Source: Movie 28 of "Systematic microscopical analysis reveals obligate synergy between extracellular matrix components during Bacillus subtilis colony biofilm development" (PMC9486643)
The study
The authors grow colony biofilms of B. subtilis NCIB 3610 and of mutants lacking extracellular matrix components on MSgg agar at 30 °C, and use time-lapse confocal microscopy to follow how the biomass grows and moves.

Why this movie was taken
It belongs to a set imaging the region next to, and interior to, the zone where single-layer cell chains expand, here viewed from the biofilm-air interface. The strain is a tasA deletion, lacking the matrix fibre protein TasA. About 20% of the founding cells constitutively express GFP (shown in grey) and 80% are unlabelled, so dark areas are not necessarily empty. Single panel; in this set-up the colony interior should lie to the left and its outer edge to the right. Z-stacks with a 10x objective, field about 890 µm wide. The printed clock runs from 12 h 0 min to 26 h 42 min, in steps of about 18 min. Scale bar 100 µm.

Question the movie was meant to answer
Without TasA, does the biomass behind the edge move over time, and if so how and in which direction?

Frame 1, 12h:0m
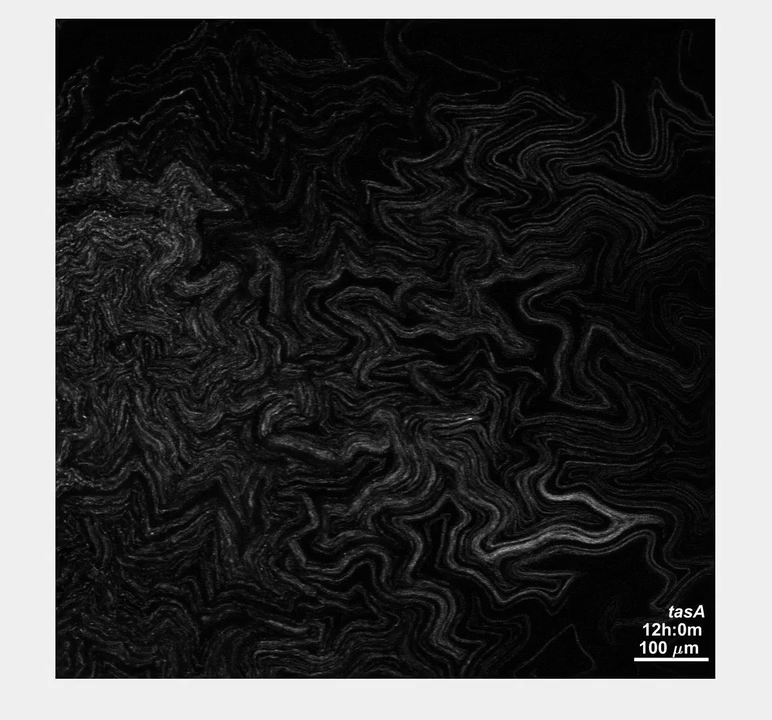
A Bacillus subtilis colony grows here as chains: daughter cells stay joined end to end after division, so each founder produces a long filament of kin. In wild-type biofilms, matrix-producing cells secrete exopolysaccharide, which swells with water and helps spread the colony, and TasA, a protein that assembles into fibres and helps bind cells together. These cells lack TasA. The experiment asks whether growth pressure still moves the biomass behind the edge, and whether that movement is outward, inward or neither. The constitutive GFP of about a fifth of the founders marks lineages and serves as a tracer, though it does not report matrix production.

At 12 h the chains are intact and already strongly folded, so TasA is not needed for chaining or for this looping. Toward the outer edge, labelled chains run as long, continuous, nested loops with hairpin turns, as expected if filaments elongating along their whole length are confined and buckle. Toward the interior, labelled cells are denser and form short, tightly crumpled segments, probably because older chains have been compressed and have begun to stack in layers. Dark gaps may hold unlabelled kin groups or bare agar. One frame cannot show movement; these folds are the landmarks to follow.

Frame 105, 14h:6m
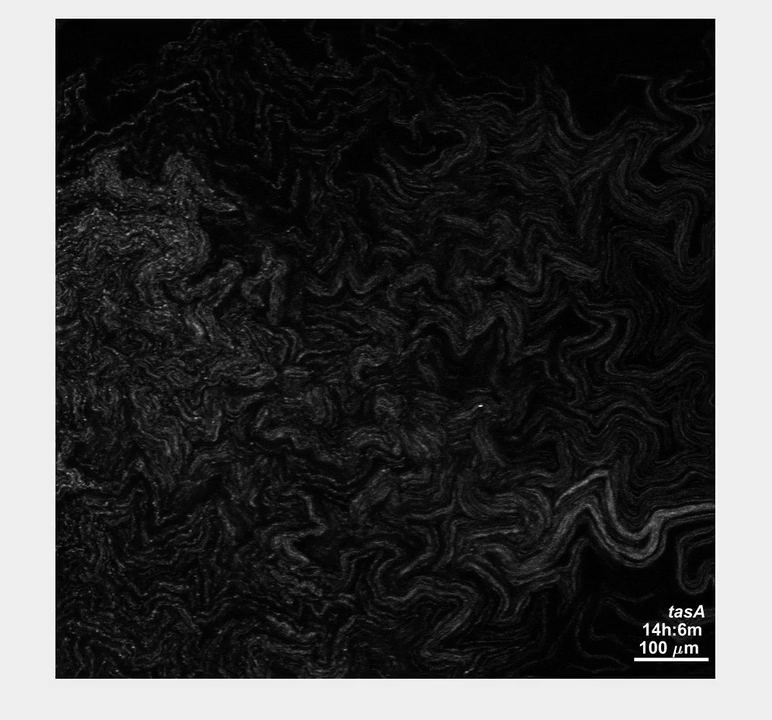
Chain growth is pushing the outer part of this region toward the colony edge, so outward movement does not require TasA over these two hours. The movement is graded: most of the dense interior cell group has shifted by only a few micrometres, mid-colony chains by about 5-15 µm, and the outer end of the brightest labelled bundle travelled at least 70 µm and left the field. This gradient fits growth throughout the biomass, with displacement adding up toward the edge, better than the whole colony sliding as one block. The burst is brief: the outermost chains advance at roughly 40 µm/h at the start, about 10 µm/h by 13 h and only about 4 µm/h by 14 h.

The bundle also buckled further, from a gently wavy strand into a deep zigzag, while the gap between its two arms narrowed and filled with neighbouring strands. The chains are probably elongating faster than outward expansion can make room, so neighbours pack together and fold. Behind them, many continuous loops now look shorter and more broken, mostly in the middle of the field. Stacking of cells into new layers is likely, but chain breakage or focus could look the same. I see no consistent inward movement so far.

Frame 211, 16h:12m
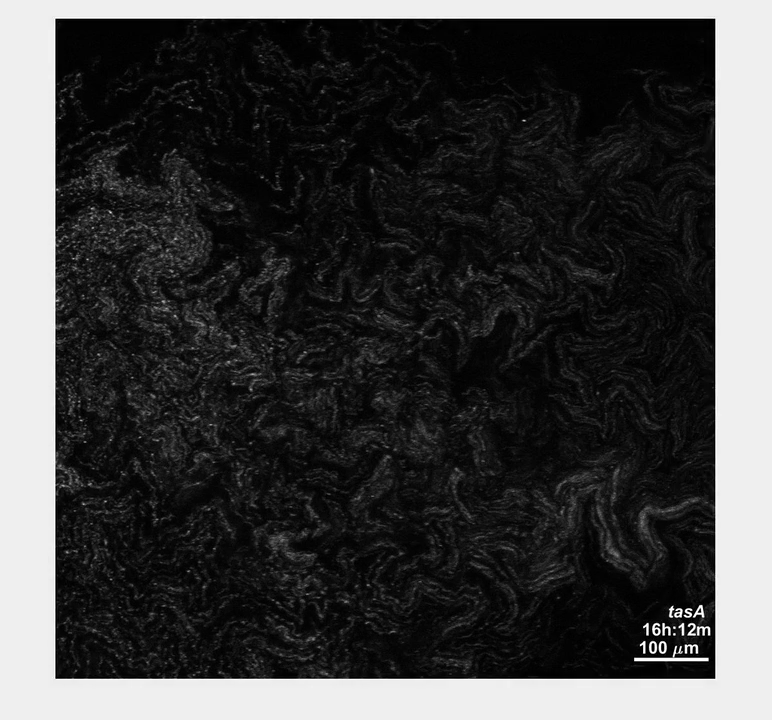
Outward movement is slowing and the chains' growth is going into tighter folding instead. Dense interior cells and mid-colony landmarks hardly moved, and some folds nearer the edge advanced only about 20 µm, against at least 70 µm for the outer bundle end in the previous two hours. The labelled bundle's hairpin deepened by roughly 30 µm, mostly by about 15 h 20 min. Its outer arm shifted slightly inward, narrowing the loop. This local return fits buckling between cells still pushed from behind and cells ahead that are advancing little; it is not evidence of inward flow of the whole biomass.

Fragmentation now reaches the outer loops: smooth, continuous strands have become short, grainy segments, and the bundle has dimmed and frayed. Continued elongation probably forces chains up into overlapping layers, though chain breakage or a changed focal plane could contribute. The large folds keep their places, so these cells remain mechanically confined without TasA, perhaps by neighbours, agar friction and remaining exopolysaccharide.

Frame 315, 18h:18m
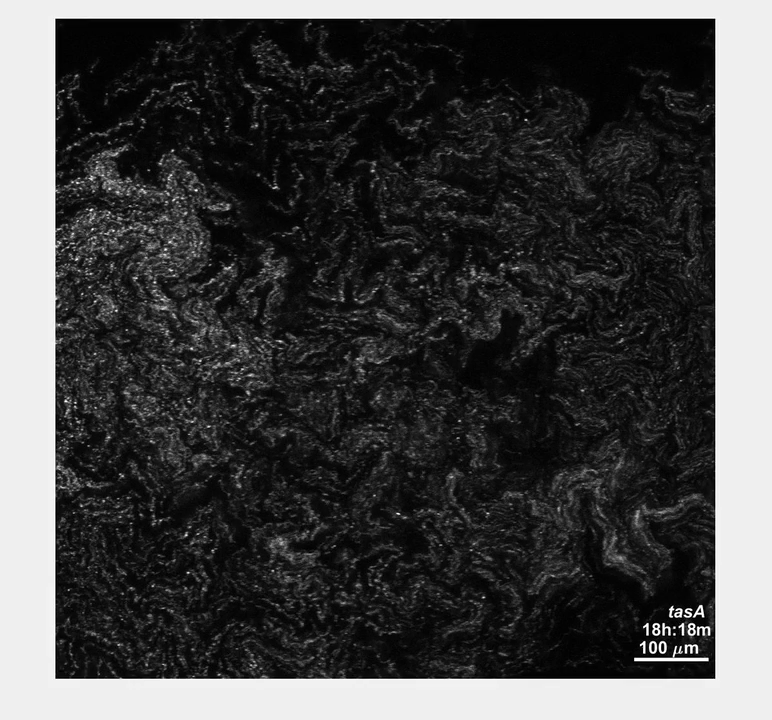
The biomass behind the edge has nearly stalled: chains still rearrange locally, but the region creeps outward by only a few micrometres, with no sustained inward flow. The dense interior group and the mid-colony folds keep their places to within about 5 µm, while folded chains and loops nearer the edge advance only about 5-10 µm. Growth has probably not stopped. Near the edge, a set of elongated folds rounds up into a compact whorl, and the two arms of the labelled bundle draw somewhat closer, though they remain tens of micrometres apart, as its strands fray. Both fit elongation continuing in confined space.

Grainy, short segments now replace most of the long loops near the outer edge, extending the earlier fragmentation. Labelled chains also fade around the dark gap in the outer half, which widens, perhaps because unlabelled kin displace them or they leave the imaged layer. If the cells are still growing, upward stacking is the likely outlet, but this view does not show thickness. Overall signal swings strongly between time points, so single comparisons cannot measure growth.

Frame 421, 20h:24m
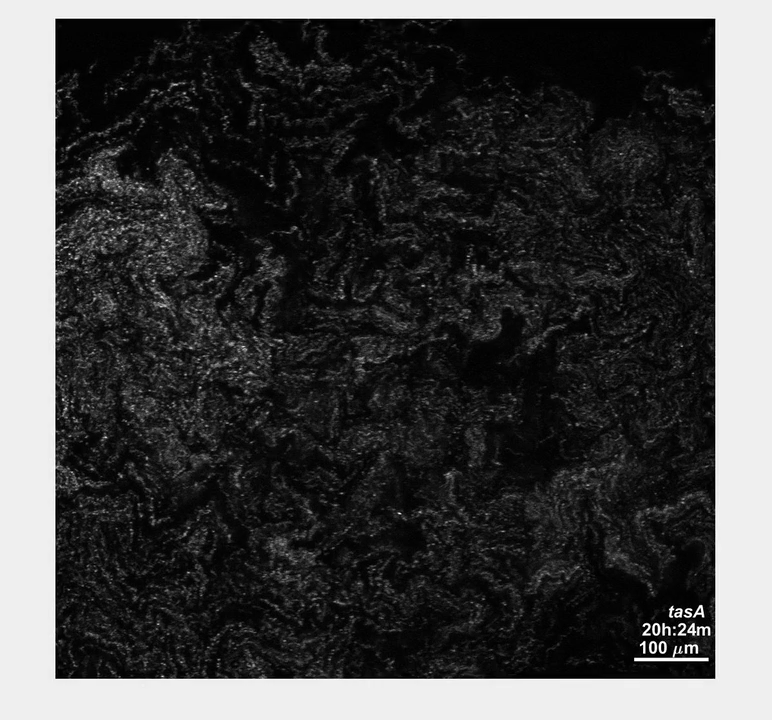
The biomass behind the edge is now nearly locked in place, and only the outermost chains still creep outward. The dense interior group, the hooked fold at its margin and the notch of the central dark gap hold position to within about 3 µm, while the whorl and the loops closest to the edge gain about 5 µm in two hours. Outward movement has thus decayed from its early burst to almost nothing.

The chains within these nearly fixed outlines still change. Parallel strands in the whorl and the labelled bundle blur into fine grain, the bundle loses its prominence over its neighbours, and faint labelled chains beside the central gap fade further, so the dark area grows below its fixed notch. Brightness flickers, but the loss of strand order persists even when the signal recovers around 19 h 30 min. Cells are probably continuing to fold or stack locally, or chains are breaking up; light scattering in thicker biomass could also blur them. Slower growth as nutrients run down would equally explain the stall, so immobility alone cannot show whether growth has turned upward.

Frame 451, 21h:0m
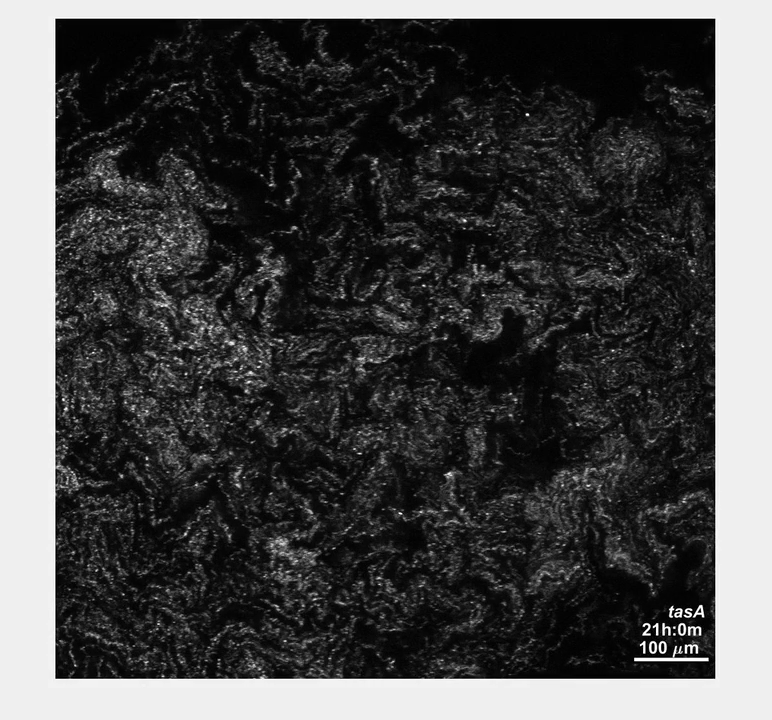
The biomass stays locked in place over these 36 minutes. The rounded margin of the dense interior cell group, the looped fold beside it, the notch of the central dark gap and the whorl near the outer edge all keep their positions within what I can resolve, a few micrometres. The chains therefore show no net outward or inward flow, and the plateau that followed the early outward burst continues.

Labelled cells look brighter, first mainly in the interior group and then more evenly toward the edge, but the folds beneath do not move. A small change in focus or detection explains a jump this quick better than a burst of growth or GFP production. Strands in the whorl and outer folds stand out more because they are brighter, but they are no better aligned than at 20 h 24 min. The parallel order that the chains lost earlier has not come back, so that loss is more than a passing dimming. Slow upward stacking and slowed growth both remain possible.

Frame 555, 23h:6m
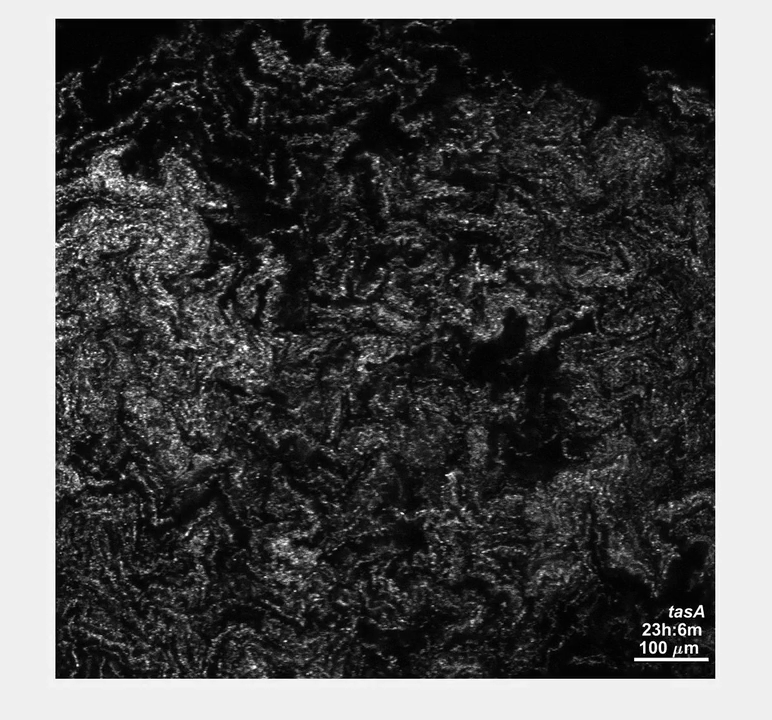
The biomass remains locked in place for another two hours, with no sustained flow in either direction. The dense interior cell group keeps its rounded margin, the looped fold beside it keeps its shape, and the notch of the central dark gap and the whorl near the outer edge stay within a few micrometres of where they were. Loops at the extreme edge creep a few micrometres further outward.

Even fine folds inside the interior group persist, and labelled chains have not spread into the dark gaps beside it. Chains elongating at their early rate should have kept buckling or displacing these folds, so growth in the imaged layer has probably slowed greatly, perhaps as nutrients run down. Growth in layers this view does not resolve remains possible.

Labelled cells end about a fifth brighter across the field than at 21 h, most strongly in the interior, while the central dark gap stays dark. Swings between neighbouring time points are probably optical, but they ride on a slow rise that has continued since about 14 h. Constitutive GFP building up as division dilutes it less, or more labelled cells stacking in place, could explain that rise. Strand order in the whorl and outer folds does not change.

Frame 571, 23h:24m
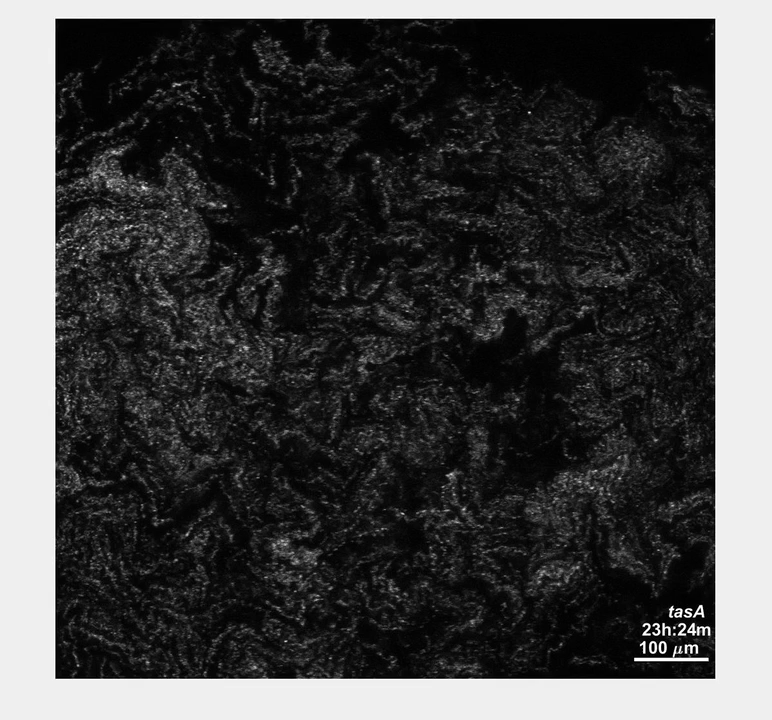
The biomass did not visibly move over these 18 minutes: the interior group's rounded margin, the looped fold beside it, the central dark gap and the whorl near the outer edge all stay where they were, within a few micrometres. Without TasA, the packed chains still show no net flow outward or inward.

Labelled cells dim by about a third across the whole field, most noticeably in the interior group, while their folds keep the same shape. GFP is a stable protein and the cells have not moved away, so a small change in focus or detection is the likely cause, rather than cell death or loss of expression. A dip at one time point says little about whether the slow brightening over the preceding hours reflects more GFP or more cells. An interval this short adds little on whether growth has slowed or continues in layers that this view does not resolve.

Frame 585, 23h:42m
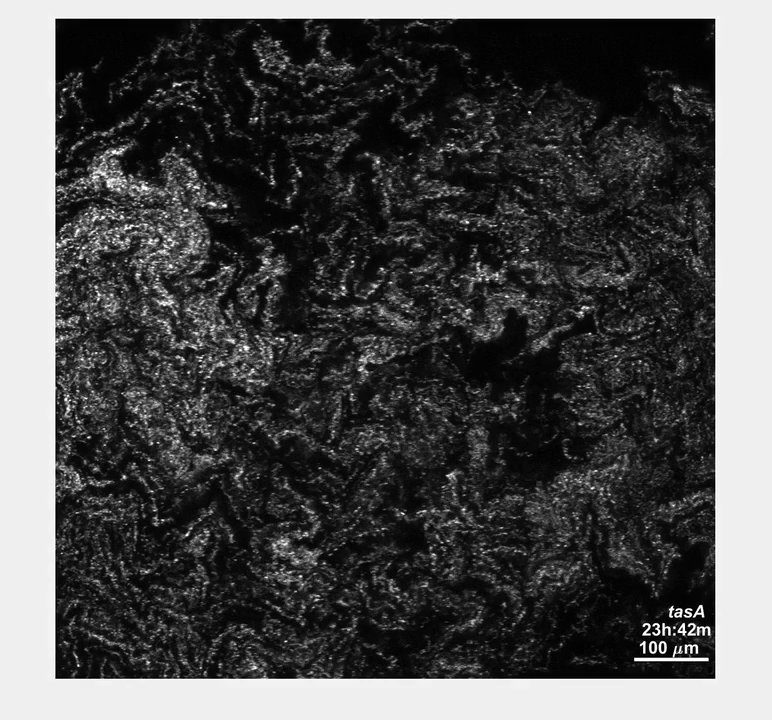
The biomass still does not move: the interior group's rounded margin, the looped fold beside it, the thin chains crossing the neighbouring dark gap and the notch of the central gap all stay in place to within a few micrometres. Without TasA, the packed chains hold their arrangement with no net outward or inward flow.

Labelled cells regain the brightness they lost in the previous interval, most strongly in the interior group, but the same folds reappear at the same places and no new chains enter the gaps. A rise this fast without rearrangement is unlikely to be growth or new GFP, so it supports my reading that the dimming was optical and that those cells were neither lost nor dying. The stronger swing in the interior may mean that the cells there sit at a different height from those nearer the edge, so a small focus change affects them more, but this view cannot confirm that.

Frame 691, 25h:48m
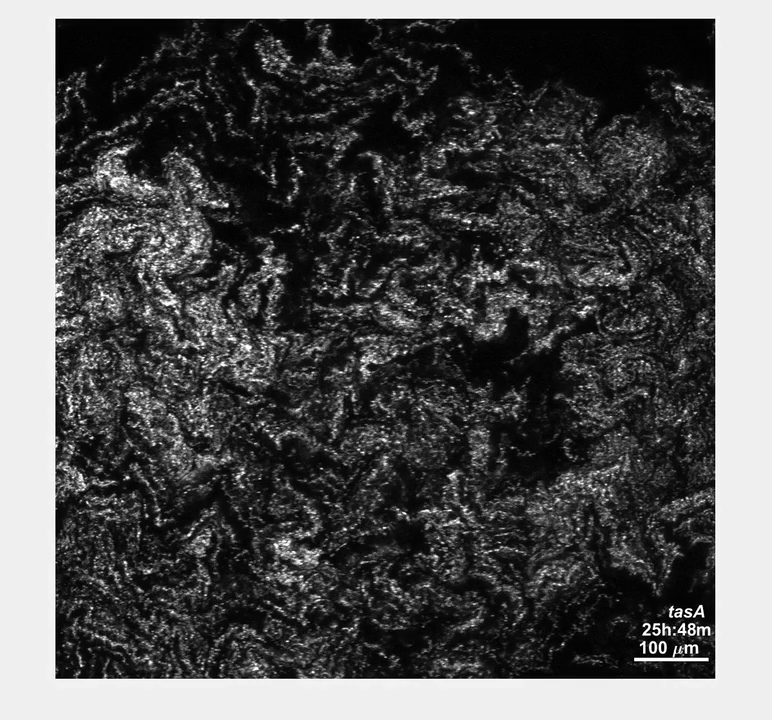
The packed chains stay locked in place for another two hours, with no sustained flow outward or inward. The interior group's rounded margin, the looped fold beside it, the notch of the central dark gap and the whorl near the outer edge all hold position to within a few micrometres. The interior chains shift outward about 4 µm and those farther out only about 2 µm, so the layer is not expanding and may be very slightly compressed, by well under one percent. A shift shared by the whole field could be stage drift, but this difference could not. Chains in this layer have therefore probably almost stopped elongating, unless new cells are going into layers this view does not resolve. Without TasA, entanglement, friction with the agar and remaining exopolysaccharide may be enough to keep the folds from relaxing.

Labelled cells dim and brighten repeatedly, too fast and reversibly for GFP turnover, so I read those swings as optical. Beneath them the signal ends about a fifth higher than at 23 h 42 min, while the central gap stays dark; GFP accumulating in slowly dividing cells, or cells stacking, could contribute. Strands stand out more because they are brighter, but they do not regain the parallel order they had early on, so their disorder is lasting.

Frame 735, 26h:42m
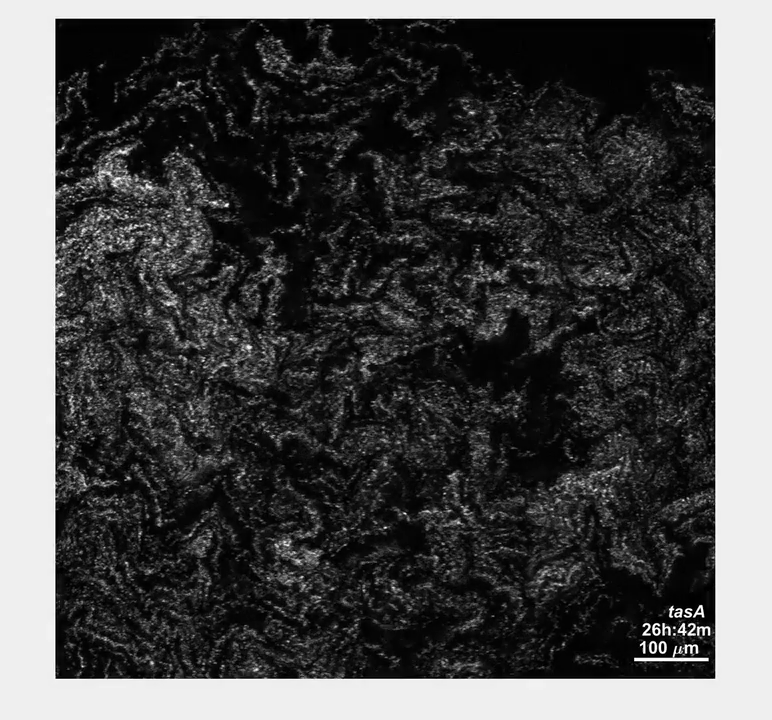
The packed chains end the movie still locked in place, with no net flow outward or inward. The interior group's rounded margin, the looped fold beside it, the notch of the central dark gap and the whorl near the outer edge hold position to within a few micrometres, and no labelled chains enter the gaps. The labelled cells dim across the field in the last 18 minutes, but their folds are unchanged, so I again suspect focus or detection rather than cell death or GFP loss.

Without TasA, then, this biomass moved outward in an early burst, mostly before about 14 h, slowed as chains buckled and packed, and was nearly still from about 20 h. I saw no sustained inward movement. Growth confined by neighbouring chains, followed by slowing as nutrients ran down, probably explains this sequence, though growth into unresolved layers remains possible. Whether TasA loss causes the stall needs comparison with wild type.

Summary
*B. subtilis* daughter cells stay joined after division, so each founder makes a growing chain of kin. Chains elongate along their length, and when neighbours and agar friction confine them they buckle into folds. At 12 h, cells lacking TasA already form long nested loops toward the edge and denser, crumpled segments in the interior, so neither chaining nor folding needs TasA. Until about 14 h, the outer biomass moves edgeward: one labelled bundle's outer end travels at least 70 µm while most interior cells shift only a few micrometres, as expected if displacement from distributed growth adds up toward the edge. The outermost chains slow from roughly 40 µm/h to about 4 µm/h in these two hours. From 14 to 18 h, they creep while the bundle folds more tightly, an outer group rounds into a whorl, and smooth loops become short, grainy segments. From about 20 h to 26 h 42 min the folds are nearly locked in place, with shifts of about 10 µm or less, part of which may be stage drift. Labelled cells meanwhile brighten more than twofold between 14 and 26 h. Crowding, slower growth as nutrients run down, or growth into unresolved upper layers could each explain the stall; this movie cannot separate them.

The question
Without TasA, the biomass behind the edge moves outward early, most strongly near the edge, then nearly stops. I saw no sustained inward flow; the inward shift of one bundle arm, mostly between 14 and 18 h, was local buckling. The movie answers direction and timing fairly clearly for this field. The 12 h and 14 h 6 min frames show the outward phase, 16 h 12 min and 18 h 18 min the slowing, and 21 h 0 min to 26 h 42 min the arrest. Companion movies of the same type help: a *bslA* deletion flows inward by tens of micrometres after about 18 h, so such a flow would have been visible here, and a *tapA tasA* double deletion stalls much as this strain does. This movie cannot show vertical movement or whether TasA loss causes the stall; that needs wild type imaged identically, and replicate colonies.

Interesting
1. Labelled chains lose their smooth, parallel order between 12 and about 20 h, first in the interior and mid-colony, then outward, and do not regain it when brightness recovers. Cells may be stacking or chains breaking; scattering in thicker biomass could mimic both, so confidence in a cause is low. High-magnification z-stacks with a membrane dye, compared with a strain defective in cell separation, would distinguish them.

2. An outer group of folds rounds into a compact whorl by 18 h 18 min and persists to the end. In other chaining *B. subtilis* colonies, localized buckling sites become crumpled, with some parts multilayered and circular (PMC6533293), so cells may pile upward here. The rounding is clear; the piling is a guess. Height maps of many whorls would test it.

3. Labelled cells brighten while the central dark gap keeps its notch but widens and darkens as faint chains beside it fade. Because the gap does not brighten too, a simple change in detector gain is unlikely. GFP may build up as division slows, labelled cells may stack, and unlabelled kin may cover the gap. Labelling the remaining founders with a second fluorescent protein, and measuring height, would separate these.

